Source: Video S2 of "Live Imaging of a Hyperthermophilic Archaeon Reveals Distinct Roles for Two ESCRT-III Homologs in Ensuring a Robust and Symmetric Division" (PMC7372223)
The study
The authors build a heated chamber with a heated cap and stage on an inverted fluorescence microscope, so that living Sulfolobus cells can be filmed at high temperature (cultures are grown at 75°C), and use it to study cell division.

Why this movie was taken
It is part of the basic description of wild-type Sulfolobus acidocaldarius (strain DSM639), showing a field of many cells. The same field appears in three panels: merge (left), membrane (middle, magenta, Nile Red) and DNA (right, cyan, SYBR Safe). Yellow circles were added by the authors to mark chosen cells in all three panels. Images are 2 min apart; the printed clock runs from 0 to 76 min. Scale bar 1 µm. Cells in this study were filmed either free or held under a soft Gelrite pad; the caption does not say which was used here.

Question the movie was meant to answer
How do the shape of the cell and the organization of its DNA change over time in single living cells, and how are the two related in time?

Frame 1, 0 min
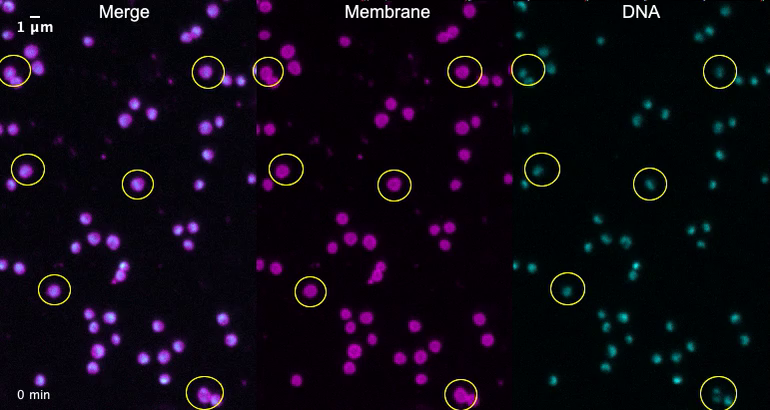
Sulfolobus acidocaldarius is a roughly spherical archaeon about 1 µm across, and each cell here shows its envelope with Nile Red and its DNA with SYBR Safe. From other work, its membrane is built largely of tetraether lipids under a protein S-layer, and its single circular chromosome is copied from three origins. Cells spend most of the cycle in G2 with two chromosome copies, then separate the nucleoids and divide using ESCRT-III homologues (CdvB, CdvB1, CdvB2) and the ATPase Vps4. No mitotic spindle is known, so how chromosome separation is timed against constriction is an open question that following both labels in single living cells can address.

At the start the population looks unsynchronised: round cells range from small to clearly larger, as expected if they are at different cycle stages. The circled cells are mostly among the larger ones, probably late in G2, and none has an obvious division furrow. Their DNA is mostly rather dim, whereas many smaller cells hold a brighter, more compact signal. The lowest circled cell is already further on: inside its own unfurrowed envelope it holds two soft DNA patches about 0.8 µm apart, and a third, brighter patch belongs to the small cell touching it. Faint membrane specks without detectable DNA are probably vesicles or debris.

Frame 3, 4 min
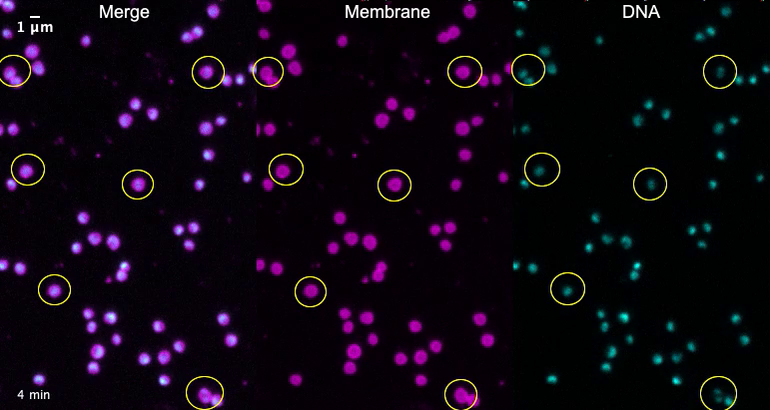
No cell divides over these 4 minutes. The circled cells keep their round outlines and size, with no furrow visible, so the ESCRT-III machinery has not begun any constriction that can be seen here. Growth would also be hard to detect: in culture, S. acidocaldarius doubles in about four hours under good conditions [PMC13584746], so 4 minutes is only a percent or two of a cycle.

DNA in the mid-field circled cell does change. Its SYBR Safe peak, measured against uncircled cells, drops by about a third between 2 and 4 min, and the patch loses definition; the upper circled cell away from the cluster, already dim, fades slightly too. The chromosomes may be loosening ahead of division, but over a single interval the nucleoid could also have turned or shifted in focus. The DNA of the small neighbours stays bright and compact.

Most cells hold their places while a few drift by less than a cell width. None swims away, although this species can make archaella, so individual cells can be followed reliably.

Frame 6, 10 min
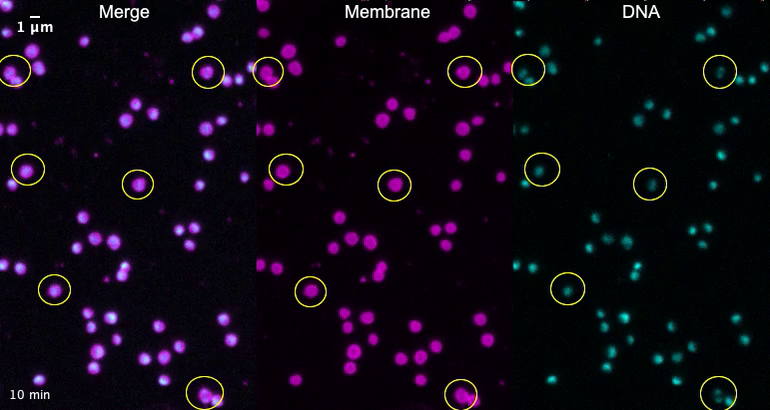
The circled cells still have not divided, and none has a clear furrow, so any separation of their DNA at this stage is happening inside an unconstricted envelope. The lowest circled cell shows this best: its two DNA patches stay about 0.8 µm apart on a steady axis while its main body remains rounded, and the brighter patch beside them belongs to the touching neighbour. Two chromosome masses are therefore already apart in this cell.

In the upper circled cell away from the cluster, the dim DNA now looks uneven, as two weak spots. If this persists, it would suggest that the two chromosome copies are parting before ESCRT-III narrows the cell, but it is close to the noise. The mid-field cell stays round, and its DNA has remained at roughly half to two thirds of its starting brightness relative to uncircled cells since 4 min. That persistence favours real loosening of the chromosomes over a passing turn. In later live imaging of this species, DNA leaves a fixed site near the membrane and becomes diffuse and mobile before it separates [PMC12557731].

The other circled cells each keep a single patch, and the uncircled cells keep their size and DNA pattern, as expected over such a small part of the cycle.

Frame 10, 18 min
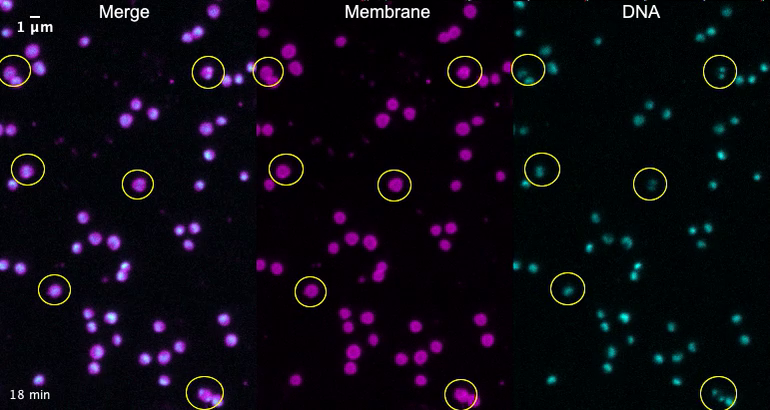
The upper circled cell away from the cluster has now resolved its DNA into two compact SYBR Safe spots inside a still-round envelope. The weak unevenness noted at 10 min was therefore real: two spots are distinguishable from 12 min, and they sharpen and brighten abruptly at 18 min, about 0.65 µm apart. This is most likely the two chromosome copies condensing into separate nucleoids. Nile Red shows no furrow, but it brightens in a band across the midplane between the spots, which could be extra membrane gathering there or the cell rounding up.

The lowest circled cell compacts its two patches, and the pair swings by about 35 degrees and moves slightly further apart between 16 and 18 min. DNA elsewhere is loosening: the mid-field cell's is faint and patchy, without a clear pair, the patch in the circled cell at the upper edge is spreading, and that in the cell to the left of the mid-field one begins to lengthen.

What separates the chromosomes is not visible here. The ParA-like SegA and its DNA-binding partner SegB help compact and separate the DNA in this species [PMC12557731], but neither is labelled.

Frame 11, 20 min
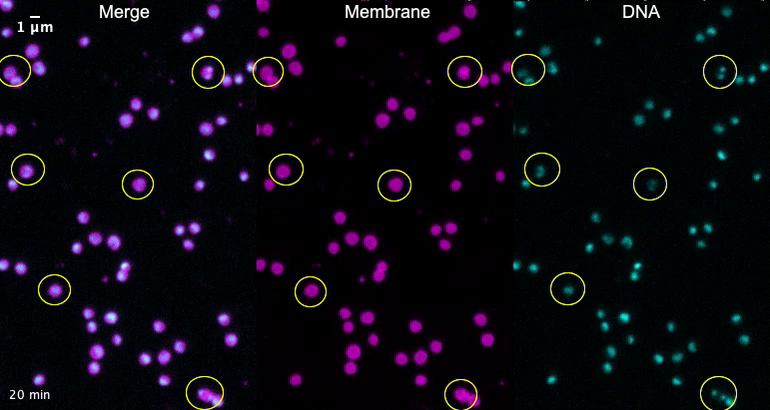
The upper circled cell away from the cluster may be starting to constrict, only about 2 minutes after its nucleoids became sharp and about 8 minutes after two spots could first be told apart. Its Nile Red envelope, round at 18 min, is now slightly elongated along the nucleoid axis with a shallow notch on one side between the two spots. A single frame could still be tilt, but the notch lies where an ESCRT-III ring would be expected. In other work, the division ring assembles before the DNA separates [PMC12557731], so a ring was probably already in place; it is not labelled here.

The lowest circled cell's pair of nucleoids swings a further 15 to 20 degrees, within an envelope that is itself reshaping beside its neighbour. In the circled cell to the left of the mid-field one, the single DNA patch now looks weakly split in two inside a round envelope. The mid-field cell's DNA stays faint and spread out, the cell below it keeps one soft patch, and the DNA of the circled cell at the upper edge remains diffuse. The circled cells are therefore not progressing in step.

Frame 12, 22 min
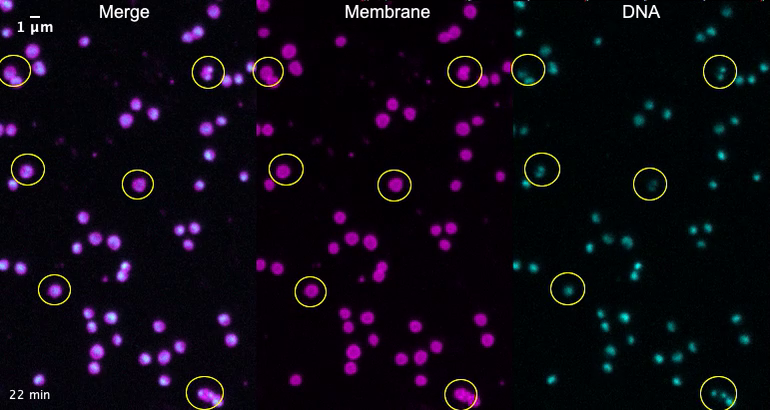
The upper circled cell away from the cluster is constricting. The notch that appeared at 20 min is deeper at 22 min and still mostly on one side, and the envelope is about 1.3 times as long as it is wide along the nucleoid axis, with one compact SYBR Safe spot toward each end. Two consecutive frames of deepening are better explained by a furrow than by tilt. ESCRT-III with Vps4 is the likely driver, though neither is labelled. One-sided ingression has also been seen by high-resolution imaging in this species [PMC8383144]. Separation therefore led visible constriction in this cell, but the interval between sharp nucleoids and furrow was short, about 2 minutes.

The lowest circled cell's envelope is lengthening along the new axis of its two nucleoids, although the touching neighbour hides part of its outline. The cell to the left of the mid-field one keeps the weak pair seen at 20 min inside a round envelope, so its DNA is beginning to part. The mid-field cell's DNA remains faint and diffuse, and that of the circled cell below it stays a single soft patch; these two have probably not yet begun compacting separate nucleoids.

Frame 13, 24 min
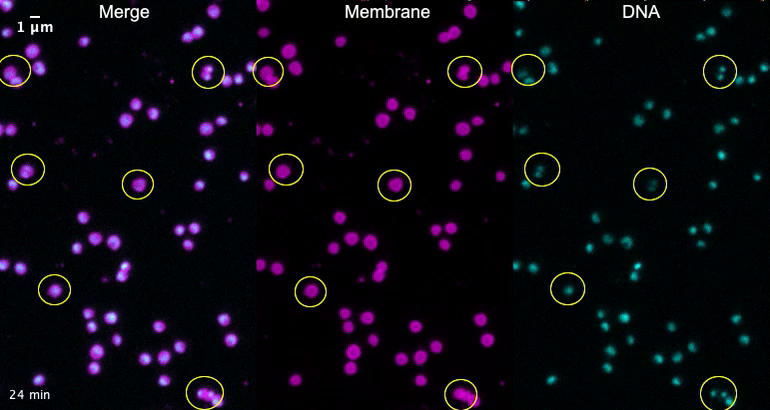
The upper circled cell away from the cluster continues to constrict. Its furrow has deepened over three consecutive frames, and the envelope is now about 1.4 times as long as wide, with the two crisp nucleoids moving apart to about 0.8 µm from 0.66 µm at 18 min. Elongation and spreading of the nucleoids along the same axis argue against the cell simply turning. The chromosomes seem to be carried apart as the two halves of the cell take shape around them, although they had already separated beforehand.

The lowest circled cell keeps its compact pair, now nearly in line with its neighbour, and its envelope is longer along that axis; a furrow is likely but the neighbour hides part of its outline. The cell to the left of the mid-field one keeps its two soft DNA patches in a round envelope. The mid-field cell's DNA stays faint and patchy, the cell below it keeps one soft patch, and the DNA of the circled cell at the upper edge is still spreading. Uncircled cells show only flicker in their DNA, so shape change is confined to cells with separated DNA rather than shared across the field.

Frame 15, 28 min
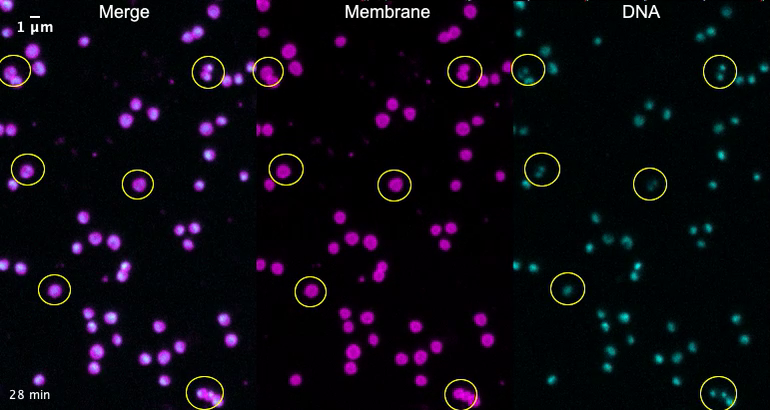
The upper cell away from the cluster now has two similar-sized Nile Red lobes, each with one compact SYBR Safe spot. The constriction that began at about 20 to 22 min continues through 26 and 28 min, and the nucleoids reach about 0.9 µm apart. In this cell DNA was distinguishable as two spots from 12 min and sharp at 18 min, so separation led visible furrowing by about 8 minutes from the first split but only 2 to 4 minutes from full compaction. The lobes still touch, and whether their cytoplasm remains connected cannot be resolved.

The lowest circled cell is also becoming lobed around its two nucleoids, in a row with its neighbour. The mid-field cell stays round with its faintest, most spread DNA so far, and the cell to its left keeps a soft pair. In the circled cell at the upper edge, the DNA is also at its dimmest, at 26 min, and spreads into an irregular loop by 28 min. Both cells look like the diffuse, mobile stage described before nucleoid compaction in this species [PMC12557731]. The soft patch in the circled cell below the mid-field one looks dimmer and less compact, possibly an early sign of the same loosening.

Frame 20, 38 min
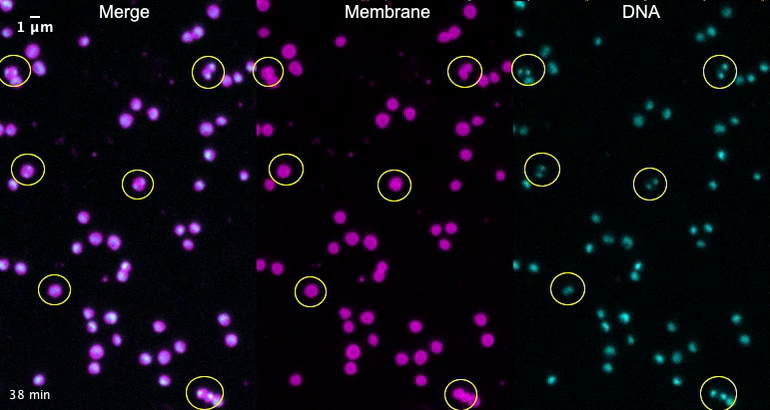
The mid-field circled cell is now reaching the stage the upper dividing cell had reached at 18 min. Its faint, patchy DNA gathers into two SYBR Safe spots by about 30 to 32 min, and they stay about 0.75 µm apart through 38 min inside a still-round envelope. Visible nucleoid separation therefore precedes any clear furrow in a second cell. Nile Red brightens in a band across this cell between the two nucleoids, as in the upper cell before it furrowed; without an indentation I would not call that constriction.

The circled cell at the upper edge, beside its neighbours, compacts its diffuse DNA into two discrete spots by 34 to 36 min, less than 10 minutes after its most spread state. The cell to the left of the mid-field one keeps the soft pair it has held since about 20 min. The soft patch in the circled cell below is stretched but not convincingly split. The lowest circled cell now has two lobes, each with a bright nucleoid.

In the upper cell that began dividing, the daughters remain touching, each with its own nucleoid. The pair has turned by 10 to 15 degrees with little change in shape or nucleoid spacing, so constriction has paused or ended as far as can be seen, and completed abscission cannot be claimed.

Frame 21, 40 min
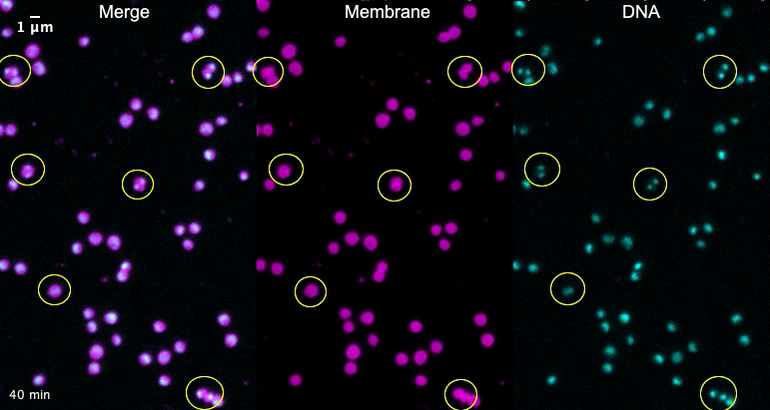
The circled cell to the left of the mid-field one is now tightening its nucleoids. The soft pair it has held for about 20 minutes becomes two sharper SYBR Safe spots with a darker gap, while Nile Red still shows a round envelope with a brighter band across it between the spots. The pair's axis also turns by about 25 degrees, so part of this clarity could come from the nucleoids turning into the focal plane.

The mid-field cell keeps its two nucleoids, which look a little more compact. Its Nile Red outline is slightly less evenly round than at 38 min, possibly an early shape change like the upper cell's at 20 min, but one frame cannot establish a furrow. If it deepens, separation will again have preceded visible constriction by several minutes. The circled cell at the upper edge holds its two spots and its envelope widens a little along their axis, perhaps the first shape change there too.

The upper dividing cell still holds two touching lobes, each with one nucleoid, and neither the groove nor the spacing changes measurably. Abscission remains unresolved. The dim DNA in the circled cell below stays stretched as a single patch, and uncircled cells show only flicker.

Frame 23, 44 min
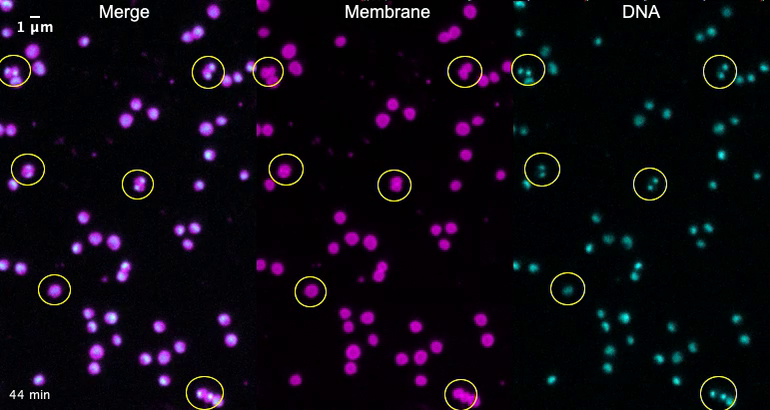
The mid-field circled cell is beginning to constrict. The uneven outline noted at 40 min develops through 42 min, and by 44 min the Nile Red envelope is about 1.3 times as long as wide along the line joining its two compact SYBR Safe spots, with a shallow waist between them. Elongation over consecutive frames favours a real shape change over flicker or tilt. Its nucleoids had been separate since about 30 to 32 min, so this second cell held them for about 12 minutes before visible furrowing.

The circled cell at the upper edge follows almost in step. Its two nucleoids are now bright and compact, and a notch appears between them on the free side of the envelope, about 8 to 10 minutes after they became discrete at 34 to 36 min. Its neighbours hide the opposite side.

The cell to the left of the mid-field one keeps its pair in a nearly round envelope. In the circled cell below, the DNA looks briefly split at 42 min but is again a single dim, stretched patch at 44 min, so the loosened DNA there is still shifting rather than settling into two nucleoids. The upper dividing cell's two lobes remain in contact, so abscission is still unresolved.

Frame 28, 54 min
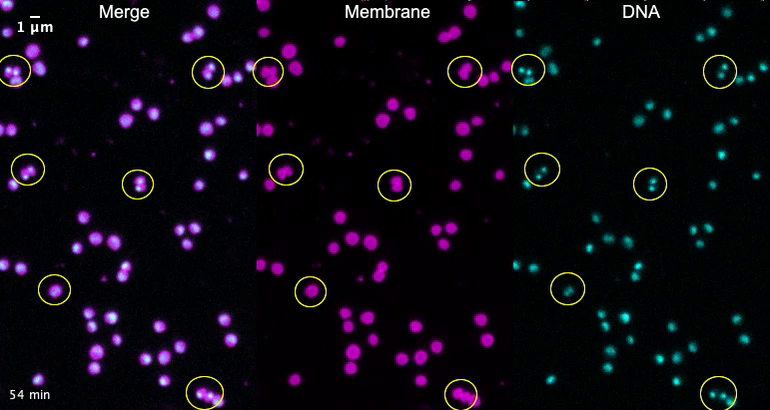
The mid-field cell is now clearly dividing, and the circled cell to its left has followed. In the mid-field cell, the shallow waist of 44 min gives a longer envelope by 46 min and two Nile Red lobes thereafter, each holding one compact SYBR Safe spot. The pair of spots turns by about 20 degrees over these minutes, so tilt may affect how clear the furrow looks.

The cell to the left keeps its two nucleoids while its envelope goes from nearly round at 44 min to notched and elongated from about 48 min, along the line joining them, and clearly two-lobed by 52 to 54 min. Its DNA had been loosely paired since about 20 min and was sharp by 40 min, so separation again visibly precedes constriction, by roughly 8 minutes from the sharp pair. Its nucleoids move from about 0.7 to 0.85 µm apart as the furrow deepens. ESCRT-III probably drives the furrows, which form between the nucleoids.

The circled cell at the upper edge now also has two clear lobes, each with a nucleoid, from about 46 min.

In the circled cell below, the dim DNA stretches and looks weakly split again at 54 min inside a round envelope, possibly early separation, though it has reverted before. The upper cell's daughters still touch, leaving abscission unresolved.

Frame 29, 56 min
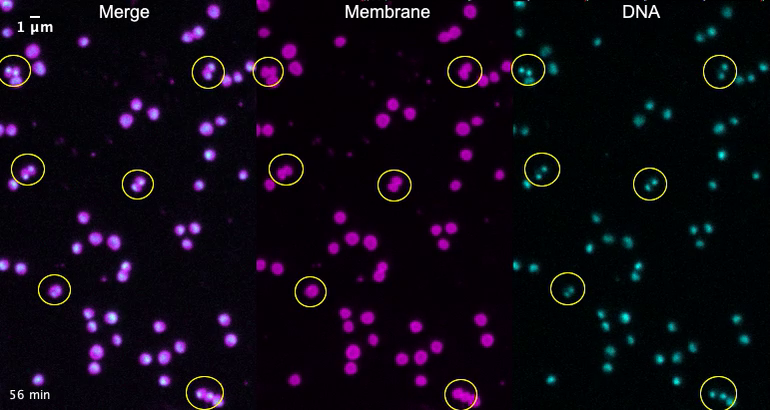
The circled cell below the mid-field one now appears to be separating its nucleoids. Its dim SYBR Safe signal, a stretched and barely split patch at 54 min, becomes two small spots with a faint gap, about 0.6 µm apart, while Nile Red still shows a round envelope. The split is clearer than at any earlier time in this cell, which strengthens the case for separation, although its DNA has reverted before. If it holds, this would be a further cell whose nucleoids part before any visible furrow.

The mid-field dividing cell turns as a unit: its two lobes and the compact nucleoid in each swing together by about 40 degrees in 2 minutes. Lobes that move together are still attached, by a cytoplasmic bridge or simply by adhesion after abscission, which this resolution cannot distinguish. The turn may be passive, or driven by the late furrow reshaping the cell.

The pair to the left of the mid-field one continues to lengthen slightly. The other dividing pairs stay in contact without clear change.

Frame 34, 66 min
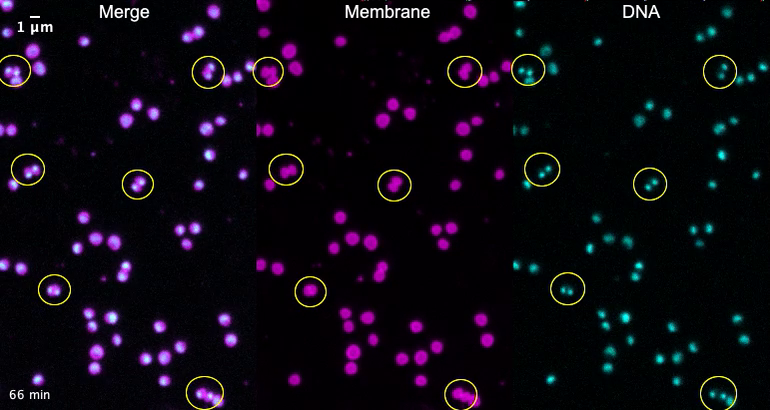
The circled cell below the mid-field one has now clearly separated its nucleoids. The two weak SYBR Safe spots seen at 56 min stay blurred until about 60 min, then sharpen and brighten into a compact pair that persists from 62 to 66 min. Compaction and separation therefore seem to proceed together, which would clear DNA from the future division plane. This persistence settles the earlier doubt: here too the nucleoids visibly part before a clear furrow. Its outline is still nearly round at 66 min, no longer than at 62, but Nile Red has brightened by 10 to 20 percent, including between the spots, as in the other cells shortly before they furrowed. In other work on this species, Vps4 strips CdvB from the ring for proteasomal destruction, which frees CdvB1 and CdvB2 to constrict [PMC10017037]; that step is not visible here.

The dividing pair to the left of the mid-field one turns as a unit, mostly by 62 min, so its lobes remain attached or adherent. The other pairs stay together, and none visibly completes abscission.

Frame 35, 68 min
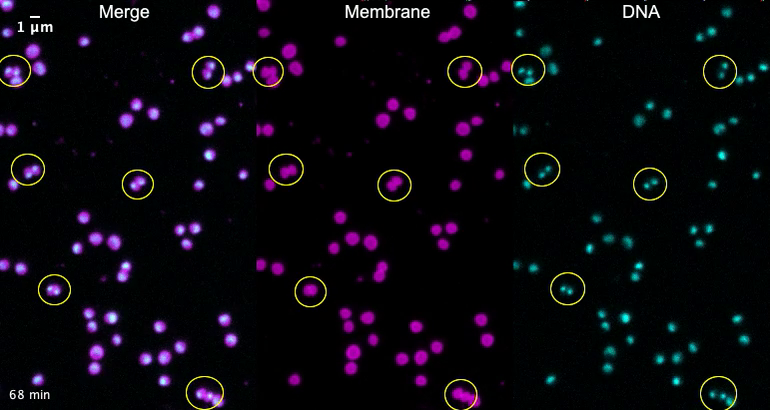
The daughters of the upper dividing cell away from the cluster abruptly rearrange. After more than half an hour with an almost constant outline, the pair becomes markedly longer and its waist narrows from about 0.9 to 0.75 µm between 66 and 68 min, while the two nucleoids keep their axis and nearly their spacing. Other pairs do not change this way in the same frame, so focus is an unlikely cause. The lobes may be relaxing after the last step of constriction or abscission, or one may have shifted against the surface; they still touch, so completed separation cannot be claimed.

The circled cell below the mid-field one still holds its two compact SYBR Safe spots apart inside a nearly round envelope, now for about 6 minutes since they sharpened. The pair's axis tilts slightly, but Nile Red shows no convincing waist. An ESCRT-III ring is probably already in place, since in this species DNA separation depends on ring assembly [PMC12557731], but the division proteins are unlabelled here.

The mid-field pair turns by about 10 degrees, both lobes and their nucleoids together, so the daughters are still attached or adherent. The other pairs stay in contact with one nucleoid per lobe, and the uncircled cells do not visibly change.

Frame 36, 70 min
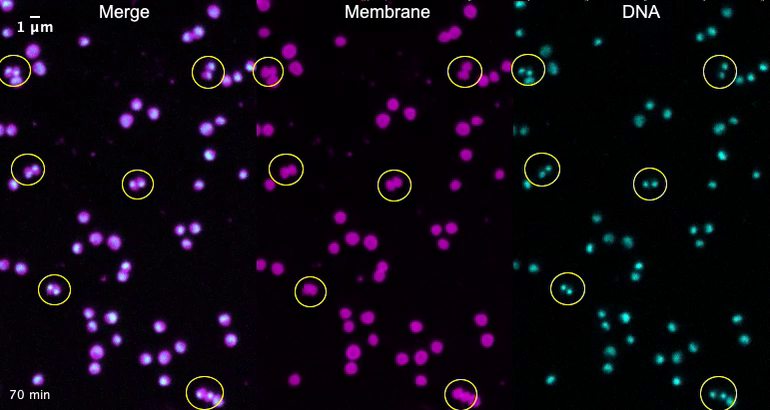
The circled cell below the mid-field one is probably starting to constrict. Its Nile Red envelope, nearly round at 68 min, is now about 1.3 times as long as wide along the line joining its two nucleoids, with a hint of a notch between them. The two SYBR Safe spots stay compact and look somewhat brighter, so the chromosomes remain condensed on either side of the likely division plane. If the notch deepens, visible furrowing will have begun about 8 minutes after the nucleoids sharpened at 62 min, within the range of the earlier cells. A single frame of shallow change could still be tilt, because the pair's axis also shifts slightly.

The mid-field pair turns by a further 20 to 30 degrees, lobes and nucleoids together and with little change in nucleoid spacing. The daughters are therefore still attached or adherent, and the turn tells us nothing about abscission. The upper pair keeps the elongated, narrow-waisted form it took at 68 min, and its lower lobe spreads sideways, so that rearrangement was not a one-frame flicker. The other dividing pairs and the uncircled cells show no clear change.

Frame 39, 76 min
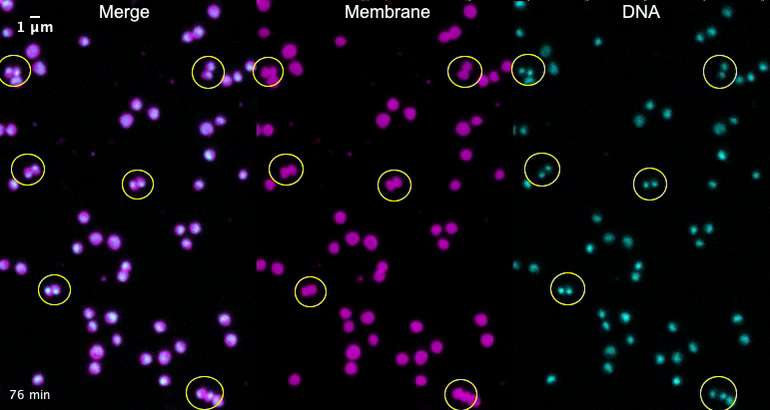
The circled cell below the mid-field one is now dividing, which confirms the notch suspected at 70 min. Its Nile Red envelope is clearly elongated by 72 min and by 74 to 76 min forms two lobes, each with one compact SYBR Safe spot. The pair swings by about 25 degrees by 72 min, so tilt may affect how clear the furrow looks. The nucleoids, already apart before the furrow, move only slightly further, from about 0.7 to 0.8 µm; in other cells the added spread during constriction was larger. The envelope therefore closes between separated chromosomes, and the forming daughters carry them a little further apart.

In this cell, visible furrowing follows sharp nucleoid separation by about 8 to 10 minutes. The circled cells reach this stage at different times, yet all show the same order: compaction and separation in a round envelope, a pause of variable length, then constriction, probably by ESCRT-III. In the lowest cell the separation itself was already under way when filming began. That order would keep DNA out of the closing furrow, but it does not show that separation triggers constriction. The upper pair keeps its narrow waist, and all daughter pairs still touch, so abscission remains unresolved.

